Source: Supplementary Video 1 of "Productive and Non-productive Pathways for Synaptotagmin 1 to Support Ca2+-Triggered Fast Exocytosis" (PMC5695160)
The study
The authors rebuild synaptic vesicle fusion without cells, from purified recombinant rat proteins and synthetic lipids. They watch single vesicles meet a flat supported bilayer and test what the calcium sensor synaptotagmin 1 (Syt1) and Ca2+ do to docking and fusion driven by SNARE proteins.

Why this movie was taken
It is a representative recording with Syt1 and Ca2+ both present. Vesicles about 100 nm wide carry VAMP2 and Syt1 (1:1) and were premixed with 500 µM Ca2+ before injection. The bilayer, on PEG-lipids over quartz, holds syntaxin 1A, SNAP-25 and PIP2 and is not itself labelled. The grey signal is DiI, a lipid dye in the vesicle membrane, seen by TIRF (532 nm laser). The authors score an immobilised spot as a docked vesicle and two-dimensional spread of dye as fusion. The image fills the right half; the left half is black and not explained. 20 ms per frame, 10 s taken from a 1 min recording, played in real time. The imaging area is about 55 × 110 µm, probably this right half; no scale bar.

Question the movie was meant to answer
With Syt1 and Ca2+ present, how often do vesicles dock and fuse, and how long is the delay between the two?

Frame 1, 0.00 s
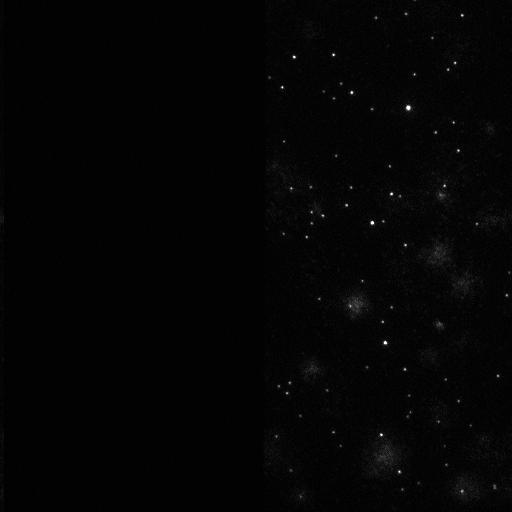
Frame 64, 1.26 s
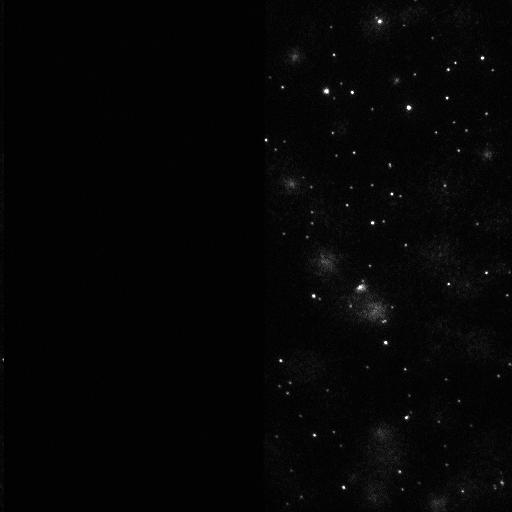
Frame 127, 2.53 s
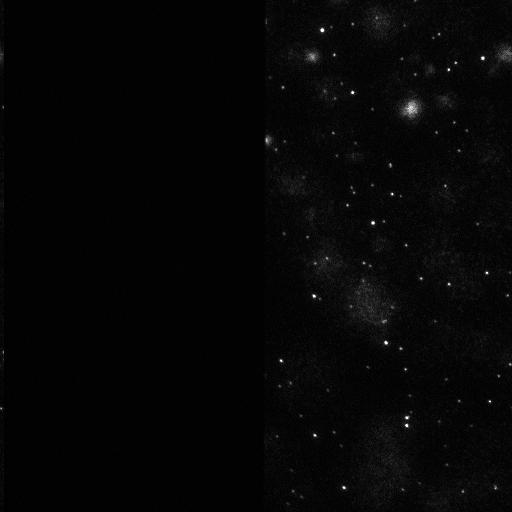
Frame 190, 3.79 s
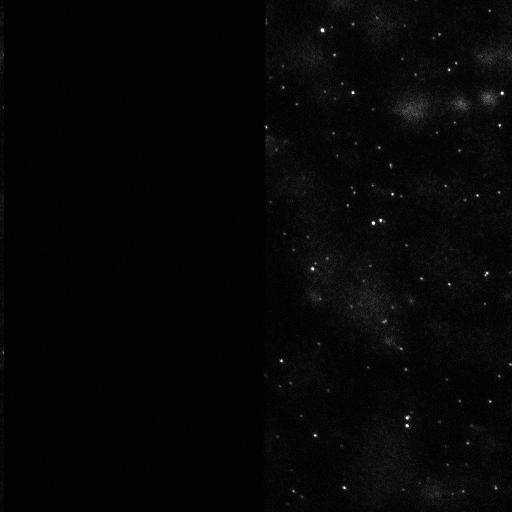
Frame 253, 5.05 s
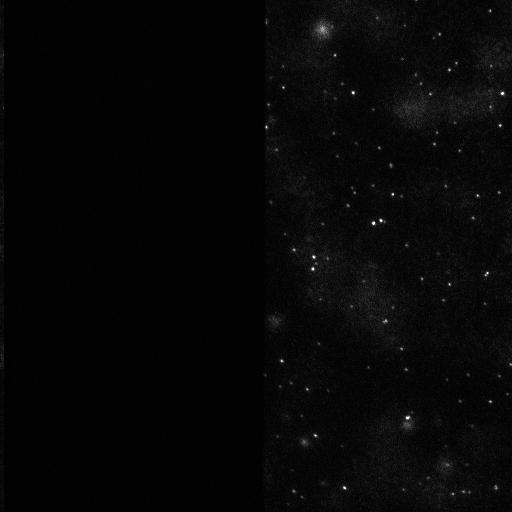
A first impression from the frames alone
A vesicle's chance of fusing seems to fall roughly 50-fold with time since docking. Seen: of about 210 arrivals, about 66 fused within 0.1 s and about 89 within 0.5 s, yet about half of the roughly 80 vesicles present at 0 s were still compact at 10 s. Inference: from these counts the fusion rate per vesicle is about 3 to 4 per second in the first 0.1 s, about 0.4 per second from 0.1 to 0.5 s, and about 0.07 per second in the old pool. One rate-limiting step would give a constant rate. Two readings are possible: vesicles differ on arrival (copy number, bad contacts), or a contact that misses its early chance settles into a less productive state, for example misassembled SNAREs or Syt1 bound to its own membrane. Slow fusers after 2 to 5 s show that the pool is not wholly dead. The second reading would mean that docking itself can inhibit fusion.

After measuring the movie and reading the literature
Most vesicle fusion happens right after docking
Of 219 vesicles seen landing on the test membrane 68 fused within a tenth of a second, while vesicles already sitting there fused at a rate roughly 50 to 70 times lower, and this movie cannot say whether they were different from the start or became so after landing.

First, what is missing: the tests that would show why the rate falls (protein counts per vesicle, rescue of the old pool, movies without SNAREs) cannot be run here, and model fitting did not decide.

The observation itself holds. Vesicles carrying VAMP2 and Syt1 with Ca2+ fuse mostly at once or much later. Of 219 clean arrivals, 126 fused, 88 were still compact at the end and 5 vanished. Sixty-eight fused within 0.1 s and 95 within 0.5 s. With unfinished waits censored, the rate per vesicle falls from 4.8 /s (0.02-0.1 s) to 0.51, 0.10, 0.076 and 0.02 /s. Of 72 vesicles docked before the movie, 30 ended in 10 s, 0.056 /s, nearly all with visible dye spread. The early rate is 67 times the pool rate (44-105), or about 53 if every passer-by is counted as a brief visit.

The refutations named by the first reader fail. One rate fits far worse. Fast fusers show no earlier spot at their site.

The cause is open. Two classes fit the full data slightly better than continuous decline (294 against 302), but without the first 0.05 s, where my timing is least sure, the order reverses (335 against 332). Arrivals that waited 0.5 s fuse at about the pool rate, yet rates may fall further after 5 s and in the pool's last third. Neighbours do not share fates, but that test had little power. Dim vesicles fuse late less often, though brightness does not predict fate in the pool. A falling average needs no loss of ability in any vesicle: fast contacts leave and slow ones stay.

One ordinary contributor is in the source paper. Fig. 4C shows that with Ca2+ about one in six docking events happens even without working t-SNAREs (by eye), and the text says Syt1-only docking did not lead to fusion. That is fewer than the 37-39% unfused at 5-9 s, so it is only part of the answer.

The essential fact is also plotted there. Fig. 2D has a large first-frame peak and thin tail, with about 70% of vesicles fusing. A 2019 study fits similar data with two exponentials and names instant, delayed and docking-only classes. What is added is the censored rate including unfused vesicles, from one 10 s movie. The result is real but ordinary; the reading that docking itself inhibits fusion is untested.

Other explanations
1. One constant rate with censoring or missed events. Against: AIC 601 against 294-302; survives thresholds. Under 0.01.

2. Fast fusers were old vesicles that brighten on fusing. Against: signal before arrival is equal for 72 fast fusers and 93 unfused (1.03 against 1.00, p = 0.53; 1 of 72 above 5), and rates hold when pre-signal is excluded. Under 0.03.

3. SNARE-independent Syt1/Ca2+ docking makes up part of the slow group. For: Fig. 4C. Untested in this movie. Probability 0.7 as a contributor, 0.2 as the main cause.

4. Vesicles differ on arrival (size, protein copies). For: docked brightness medians are 41.6 (fused 0.13-1 s, 28), 55.7 (later, 26) and 38.4 (unfused, 93), p = 0.04 for the first two together against unfused; the dimmest third fuses late at 0.018 /s (3 events), the brightest at 0.145 (14). Against: every brightness third still shows a 26- to 207-fold fall, and brightness does not predict fate in the old pool (p = 0.90). Probability 0.35.

5. Early branching or ageing after docking (misassembled SNAREs, misplaced Syt1). Fits the curve as well as 4; continuous decline is not excluded. No direct evidence. Probability 0.3 together.

6. Fusion-poor patches of bilayer. Neighbours share fates no more than chance (0.506 against 0.507), but planted patches were detected only 13-70% of the time, so this is not excluded. Probability 0.1.

7. Bleaching or detachment taken for pool fusion. Against: dye step at nearly all endings.

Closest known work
Nearest: PMC6437117 (opened), a similar DiI supported-bilayer assay with the same 20 ms classes: instant, delayed and docking-only; double exponential of 2-5 ms and 100-200 ms; 40-60% of docked vesicles merge, about 70% of these within 20 ms. Same: two-phase timing and an unfused remainder. Differs: no Syt1 in the passages read, only merged vesicles are fitted. Left as new: a censored rate that includes unfused vesicles, and the slow pool rate (about 0.05-0.06 /s) with Syt1 and Ca2+.

PMC5695160 (source, opened): see above.

PMC5352703 (opened): review; delays after docking in earlier work fitted by 3-8 parallel reactions. Differs: shape of fast delays, not a long-lived pool.

PMC4499801 (opened): docked-only, stalled and fully fused vesicles on pore-spanning membranes. Same: mixed fates. Differs: larger vesicles, no Syt1.

PMC6349546, PMC7220375, PMC5986196 (abstracts only): Syt1 clamp; loosely and tightly docked states.

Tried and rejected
- My first conclusion, that two classes beat continuous decline, was withdrawn: it depends on the first 0.05 s, where timing is good only to 1-2 frames.
- My first reading of the spatial test as evidence against patches was weakened: planted patches were found only 13-70% of the time.
- Simple tracking of all spots gave fragments over dye clouds; replaced by a step detector with strips checked by eye.
- Spot disappearance as fusion time was replaced by a width criterion for fast events.
- Brightness as the full cause: rejected.
- Change of the early fusing fraction over the movie: none seen.
- Lull in pool fusion in the last 2.2 s: found after looking, not pursued.

